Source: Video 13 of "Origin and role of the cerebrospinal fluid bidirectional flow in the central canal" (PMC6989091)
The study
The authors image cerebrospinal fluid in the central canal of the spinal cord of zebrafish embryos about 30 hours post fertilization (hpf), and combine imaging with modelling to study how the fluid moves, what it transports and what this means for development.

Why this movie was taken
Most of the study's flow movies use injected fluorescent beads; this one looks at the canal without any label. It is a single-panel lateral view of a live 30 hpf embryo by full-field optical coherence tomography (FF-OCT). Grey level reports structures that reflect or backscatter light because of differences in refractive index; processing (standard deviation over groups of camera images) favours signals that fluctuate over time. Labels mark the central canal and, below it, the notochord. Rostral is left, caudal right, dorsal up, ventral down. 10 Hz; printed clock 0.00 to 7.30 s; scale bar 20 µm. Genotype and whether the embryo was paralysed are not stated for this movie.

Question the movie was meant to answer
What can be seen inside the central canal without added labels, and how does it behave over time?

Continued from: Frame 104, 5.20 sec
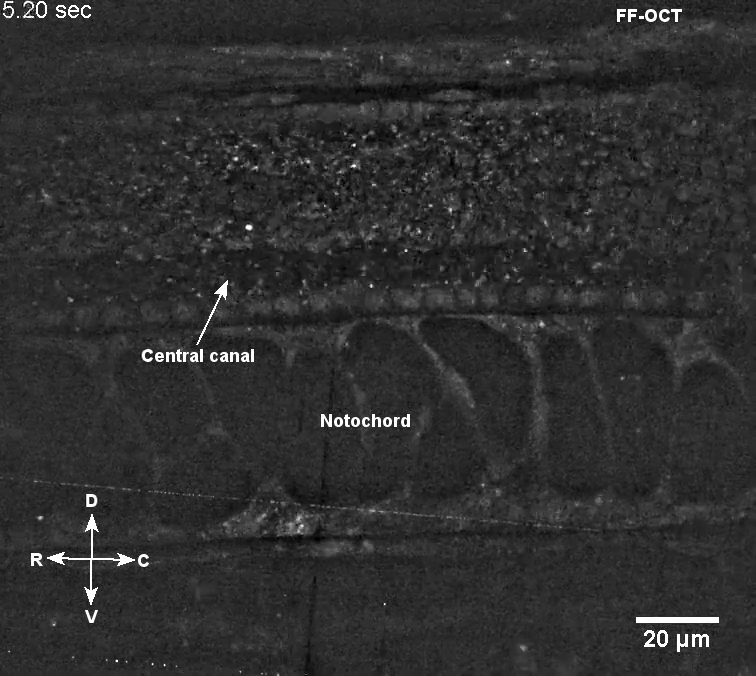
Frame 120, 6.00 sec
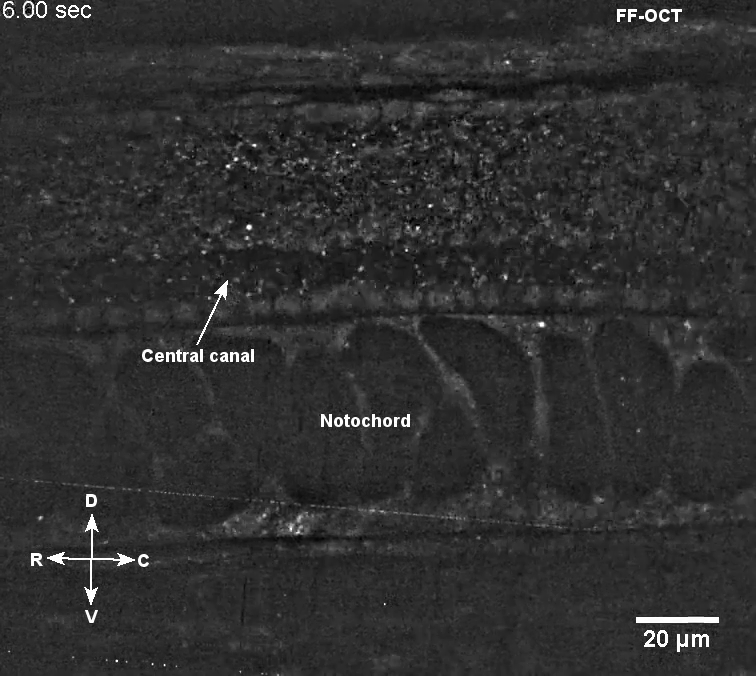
The dorsal return flow is again plain in single particles: one moves about 5 µm rostrally in just under 1 s, ending at 6.00 s, and another lower in the dorsal half covers 3 µm between 5.40 and 6.00 s. That is about 5 µm/s, while scatterers beside the dorsal wall move much less. Near the ventral wall the fluid's displacement is weaker and patchy, but caudal along most of its length, as ciliary pumping predicts.

The floor plate keeps its apical structures anchored. The mid-canal site about 28 µm caudal to the clearest one still carries changing rods and spots. By 6.00 s the strongest signal near the floor plate is a compact spot about 6 µm caudal to the clearest structure, at the neighbouring site that held a leaning rod earlier in the recording. The neighbour's cilium turning or re-entering the section would explain this; no stroke is resolved.

Below the notochord another reflective streak runs caudally from 5.20 to 5.50 s at about 200 µm/s, probably blood cells in the aorta. A granule just beneath the floor plate brightens without moving, so the tissue is still.

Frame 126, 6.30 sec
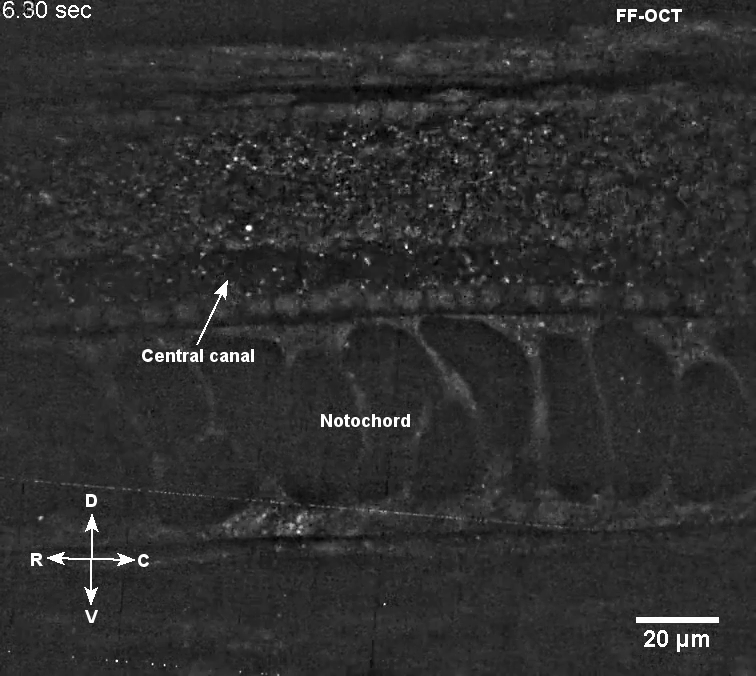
The floor plate keeps its anchored structures while the fluid above moves past them. The compact spot that had become strongest at 6.00 s stays at the same site above its cell at 6.10 s, then weakens almost in place. About 22 µm farther caudally, the rod in mid-canal, leaning dorsally and caudally, is distinct at 6.20 s at the site it has occupied since the start, and fainter at 6.30 s. Both suit cilia varying within a thin section, though no stroke is resolved.

Over this 0.3 s the flow is hard to measure: dorsal scatterers shift rostrally by only a fraction of a micrometre, and near-wall ones caudally by about as much. The directions agree with the return flow and ciliary drive seen earlier, but the steps are close to the error. By 6.30 s several bright scatterers have appeared higher in the lumen, probably particles entering the section.

The granule beneath the floor plate dims sharply by 6.10 s and partly recovers without shifting. A granule turning or jiggling in place would do this, since floor plate and notochord keep their pattern.

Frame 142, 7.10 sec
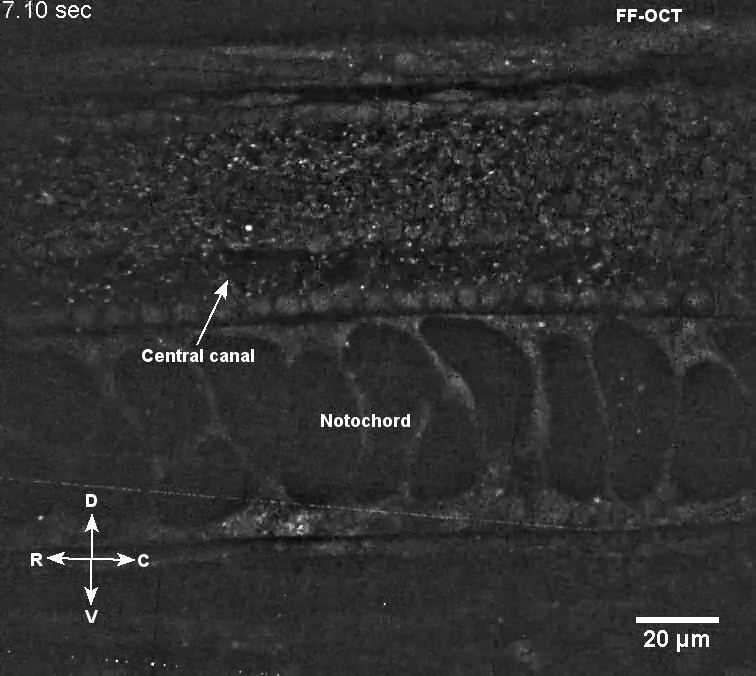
The canal shows a tethered structure and moving fluid side by side. The rod in mid-canal seen at 6.20 s recurs within about 1 µm through 6.50 and 6.80 s and is distinct again at 7.10 s, still leaning dorsally and caudally. At several µm/s, flow would have carried a free particle 2 to 4 µm or more in this 0.8 s, and the site has been occupied since the start, so this one is probably tethered. Because it lies well above the floor plate cells, it could be a cilium's distal part. No stroke is resolved.

In the dorsal half, by contrast, scatterers drift rostrally at 2 to 3 µm/s on average, and one that appears at 6.70 s moves toward the head at about 5 µm/s. Scatterers against the dorsal wall barely move.

Below the notochord a fainter reflective streak runs caudally from 6.80 to 7.10 s at over 200 µm/s, again probably blood cells. The floor plate and notochord keep their places and outlines, so neither contraction nor tissue displacement drives the fluid here.

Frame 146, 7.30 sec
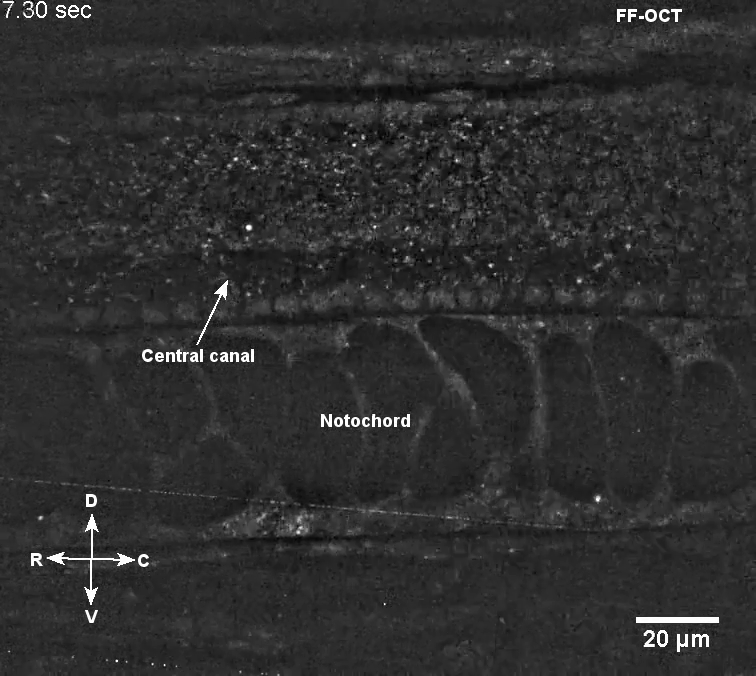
The floor plate side of the canal still holds its anchored structures as the recording ends. The mid-canal rod persists within about 1 µm at 7.20 s and changes little in brightness by 7.30 s. A compact spot about 5 to 6 µm away, rostral and ventral to it, stays within about 0.5 µm and brightens. The spot lies roughly along the rod's tilt, so the two might be parts of one long cilium, or belong to neighbouring cells.

The dorsal fluid still moves rostrally, at roughly 3 to 6 µm/s in this 0.2 s, and the particle followed since 6.70 s has now gone nearly 4 µm toward the head. The floor plate and notochord stay still.

Overall, the unlabelled canal contains endogenous, probably vesicle-sized scatterers and anchored, cilium-like structures. The scatterers show the dorsal rostral return flow clearly, at about 4 µm/s, and a weaker, patchy caudal movement in the ventral half, the pattern expected from ventral ciliary pumping. A ciliary stroke itself cannot be demonstrated.

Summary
The embryo's central canal is a fluid-filled lumen about 9 µm high, lying over a single row of floor plate cells. Throughout 0.00–7.30 s it scattered weakly but contained small endogenous scatterers, probably vesicles or lipoproteins. In the dorsal half these drifted rostrally together: about 4 µm/s at 0.00–2.20 s, with single particles followed for 0.5 to over 2 s (for example 0.70–2.80 s, 4.20–5.10 s and 6.70–7.30 s). In the ventral half, displacement was weaker and patchy, caudal along most of the canal but reversed over one short stretch.

Near the ventral wall, rods and spots stayed at fixed sites while changing signal. Most leaned dorsally and caudally, and most sat near borders between floor plate cells. They are probably cilia.

The floor plate and notochord neither shifted nor changed their pattern, so tissue movement does not drive the fluid. Beneath the notochord, reflective streaks ran caudally at roughly 140–250 µm/s (0.00–0.30, 1.20–1.50, 2.10–2.70, 5.20–5.50 and 6.80–7.10 s), probably blood cells in the dorsal aorta.

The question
The movie answers it well, except for the cilia themselves. Without labels the canal shows bright endogenous particles in a dark lumen at all times, and they reveal flow. The dorsal return toward the head is clear: displacement grows steadily with time, many particles share it, and neighbouring tissue shows none. The ventral caudal flow is supported less strongly, with fewer particles persisting and anchored structures among them. Earlier FF-OCT work reports the same bidirectional pattern, about 4.4 µm/s ventrally and 6.8 µm/s dorsally, with local vortices (PMC6143598). Anchored, cilium-like structures are best seen at 0.00–2.40 s. After about 2.8 s the recording carries over much of each previous image, so later persistence counts for less and later speeds are lower limits. No ciliary stroke is resolved at 10 Hz, and the particles' identity is unproven.

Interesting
1. Anchored structures sit about 6 µm apart along one stretch, close to the floor plate cell spacing and near cell borders. This could mean one prominent cilium per cell, docked at its posterior edge, as known for the zebrafish floor plate (PMC11393834). I am confident they are anchored, moderately that they are cilia, and less that they sit on the posterior side. Labelling cilia and membranes, imaging above 100 Hz, and comparing polarity and cilia mutants would test it.

2. Ventral movement was caudal along most of the canal but rostral above the clearest anchored row at 0.00–2.20 s. A local vortex around beating cilia could cause this. Confidence is low, because few particles contribute. Longer recordings with better ventral tracking, beside labelled cilia, would test it.

3. I recognised no continuous Reissner fibre, although it spans the canal by 24 hpf (PMC6089837). It may lie outside the section, scatter weakly, or fluctuate too little to survive the processing. Confidence that its absence here is biological is low. FF-OCT through depth in embryos with tagged SCO-spondin would decide.

